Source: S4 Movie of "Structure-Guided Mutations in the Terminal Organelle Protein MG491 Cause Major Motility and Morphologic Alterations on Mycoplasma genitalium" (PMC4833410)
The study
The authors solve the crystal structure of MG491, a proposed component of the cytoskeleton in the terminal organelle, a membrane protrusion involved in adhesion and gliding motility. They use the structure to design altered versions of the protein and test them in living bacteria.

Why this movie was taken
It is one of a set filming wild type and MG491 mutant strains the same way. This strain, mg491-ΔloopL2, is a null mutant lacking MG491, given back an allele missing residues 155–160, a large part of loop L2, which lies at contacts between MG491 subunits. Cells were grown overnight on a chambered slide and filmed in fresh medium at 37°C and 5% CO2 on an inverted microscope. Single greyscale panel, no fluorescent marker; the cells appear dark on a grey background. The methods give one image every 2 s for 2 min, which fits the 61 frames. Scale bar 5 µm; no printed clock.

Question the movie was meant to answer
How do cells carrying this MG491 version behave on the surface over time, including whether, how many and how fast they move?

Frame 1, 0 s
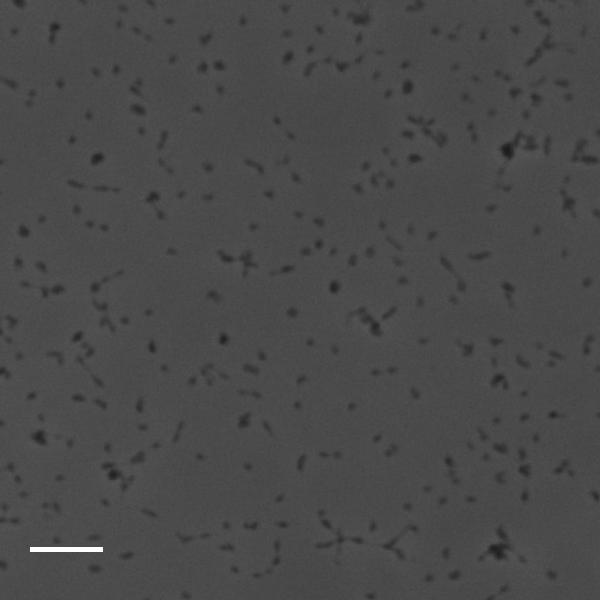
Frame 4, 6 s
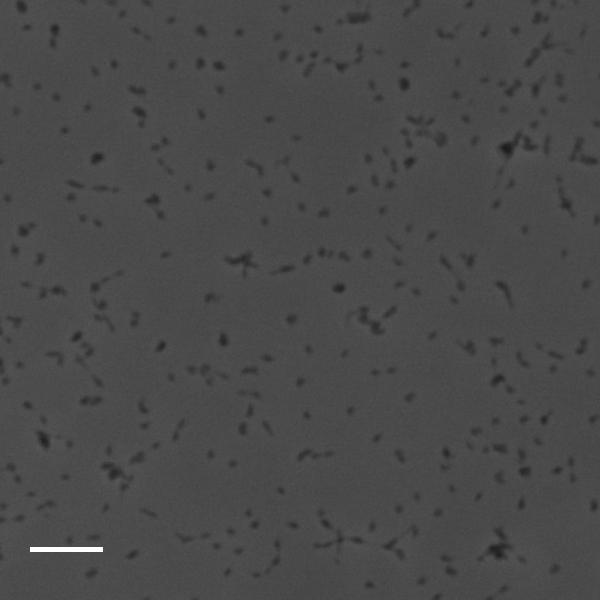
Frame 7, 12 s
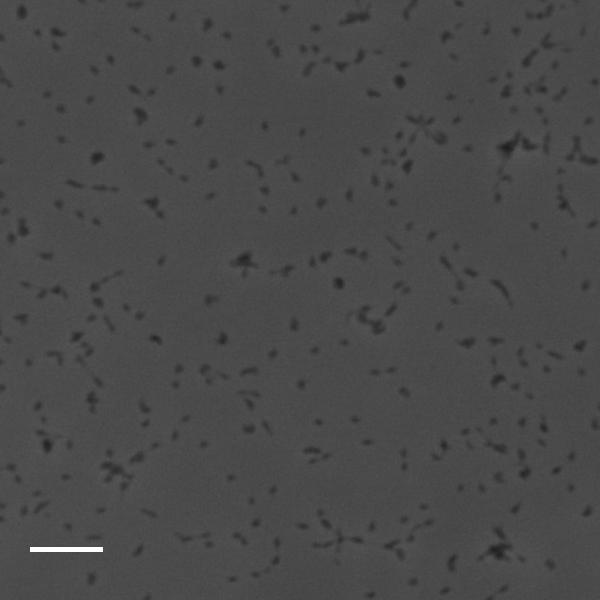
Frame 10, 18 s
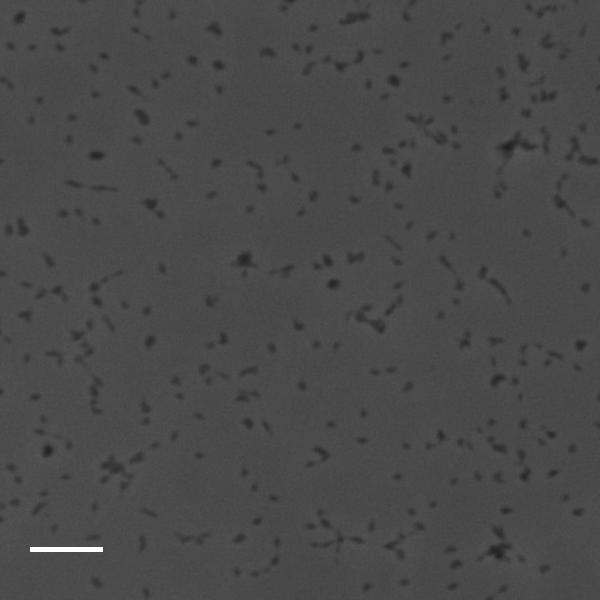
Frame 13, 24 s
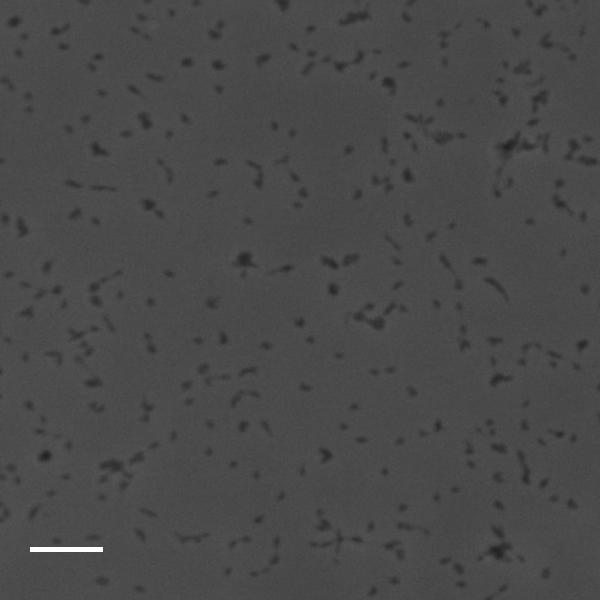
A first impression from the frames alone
A thick dark body slowly completes one wide clockwise circle. The notes treat thick bodies as creeping or as temporary clusters. Read by eye across the sheets, this one moves right and down, then left (about 24-50 s), up (about 54-66 s) and right again. It returns close to its start at about 96 s and then continues. The loop is roughly 1.5 µm across at roughly 0.05 µm/s, less than half the small-cell speed and about twice the 0.7 µm loop width. It stays compact, so this is one coherent steered body. Several organelles pulling at random should give a jittery path. It may be one large or pre-division cell steered by a dominant organelle, or a tight cluster with a net torque. Slow, wide circling of heavy bodies would show how gliding and turning scale with load.

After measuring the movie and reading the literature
A thick dark clump glides once in a circle
One dark body, about three times as dark as a typical Mycoplasma cell, glides smoothly round one clockwise circle about 1.4 µm wide, turning its shape with its path, but the circle is ordinary in size and the body may be a small clump of cells.

Mycoplasma genitalium glides with a polar organelle that is both motor and guide. The first reader picked out one thick dark body that seemed to trace one wide clockwise circle.

The observation holds, as a single event. Of 11 dark bodies tracked in this movie this is the only one with a smooth single-centre loop, and none of 20 in the five other movies has one. Drift-corrected, it turns clockwise through 411°, 95% of steps in the same sense. Between frames 8 and 52 it keeps to a circle of radius 0.67 µm within 0.06 µm, and at frame 57 it is 0.04 µm from its frame-8 position. Drift is at most 0.14 µm. The outline rotates with the heading, 477° against 410°, while three near-stationary dark bodies show no net turning beyond about 40°. It moves as one stiff object. One correction: it closes on its frame-8 position at about 112 s, not on its start at 96 s.

The interpretation is partly right. Persistent steering is seen; its cause is untested. The circle is not unusually wide: 74% of the 42 smooth loops here are no wider. Darkness does not predict turning radius in any strain. In the reader's favour, the body is slower than 90% of those loops, and darkness goes with lower speed in this movie, though not in wild type. Slowing with load is therefore possible; widening with load is not shown.

What the body is cannot be settled without markers. It is 3-4 times as dark as the median object. A small cell separates in frames 1-7 and another makes contact in frames 52-56 and is not seen again; its uptake is inferred. The reader listed cell exchange as a refutation; it happens only at the two ends. Other dark bodies here form by joining or folding, and a dark wild-type body comes apart into two. I prefer a small clump (about 60%). Against this, the other dark bodies do not loop smoothly, and one large multi-organelle cell fits the clean stretch as well (about 35%); 26.2% of this strain's cells have several organelles.

The source passages and figures opened report averages and morphology, not track shape or clumps. The nearest paper opened, a review, already links organelle angle to gliding direction in single cells. What is left is one example of a thick body steered in the same way. More such bodies, filmed with organelle and DNA markers, would be needed to go further.

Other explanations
1. One large or pre-division cell with a dominant organelle. About 35%. For: compact and stiff for 90 s; clumps rarely loop smoothly; 26.2% of this strain's cells have several organelles (Fig 7f); the early separation could end a division. Against: 3-4 times median darkness, contacts at both ends.

2. Stage drift or flow. Under 1%. Drift is at most 0.14 µm and stationary dark bodies neither travel nor turn.

3. Chance closure of a random path. Under 3%. Sign-shuffle p about 5e-5. But it was picked by eye as the best of 11 dark bodies, so the p-value is optimistic.

4. Circle widened by load. About 5%, overlapping with 1 and the preferred reading. Among loops, darkness does not predict radius: this strain rho 0.18 p 0.11, WT -0.09 p 0.51, mg491cat 0.10 p 0.49, C87S 0.09 p 0.87 (n=6), F157A-F158A 0.21 p 0.24.
Going against a flat dismissal of load: the body is slower than 90% of smooth loops here, and darkness goes with lower speed in this movie (rho -0.47, p<0.001). It does not in WT (0.13, p 0.38) or the other strains. So slowing with load is possible in this strain, widening is not shown.

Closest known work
Nearest opened paper: PMC4923136 (passages), a review stating that P65/MG217 may set gliding direction through the organelle's angle to the cell axis, since deleting MG217 changes gliding direction (citing Burgos et al. 2008, not opened). It covers steering of single cells. Left as new: one example of a thick body steered the same way, outline locked to heading.
PMC4833410 (source, passages): same movie and strain, averages only.
PMC2759538 (passages): same species and assay, wild type 0.152 µm/s, 2-minute tracks in Fig 4 (figure not seen); organelle is motor and guide. No circling or clumps in the passages.
PMC8481357 (passages): Flavobacterium microcolonies glide as units and merge; speed rises with size. Different organism, machinery and scale (over 37 µm).
PMC8498583 (abstract only): M. pneumoniae stall force about 20-24 pN with a bead as load.
PMC11984735 (passages): M. pneumoniae movies with antibodies; nothing on clump circling found.

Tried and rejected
Stage drift, repeated frames and chance closure. The claim that the loop is about twice the small-cell loop width: median smooth-loop radius here is 0.59 µm, width about 1.2 µm, against about 1.4 µm. Load-dependent radius. A strain-wide clockwise bias: only 22 of 78 full loops here are clockwise, 25 of 51 in WT. General clump circling: 1 of 11 here, 0 of 20 elsewhere. Limits: the tracker breaks or swaps at contacts, so population speeds and handedness are approximate, and long-track counts favour isolated bodies; most dark bodies in the other movies are stationary (2 of 20 exceed 0.7 µm), so they test moving clumps weakly. The measure does separate known cases: no loops in non-motile dNt, 31 in WT.

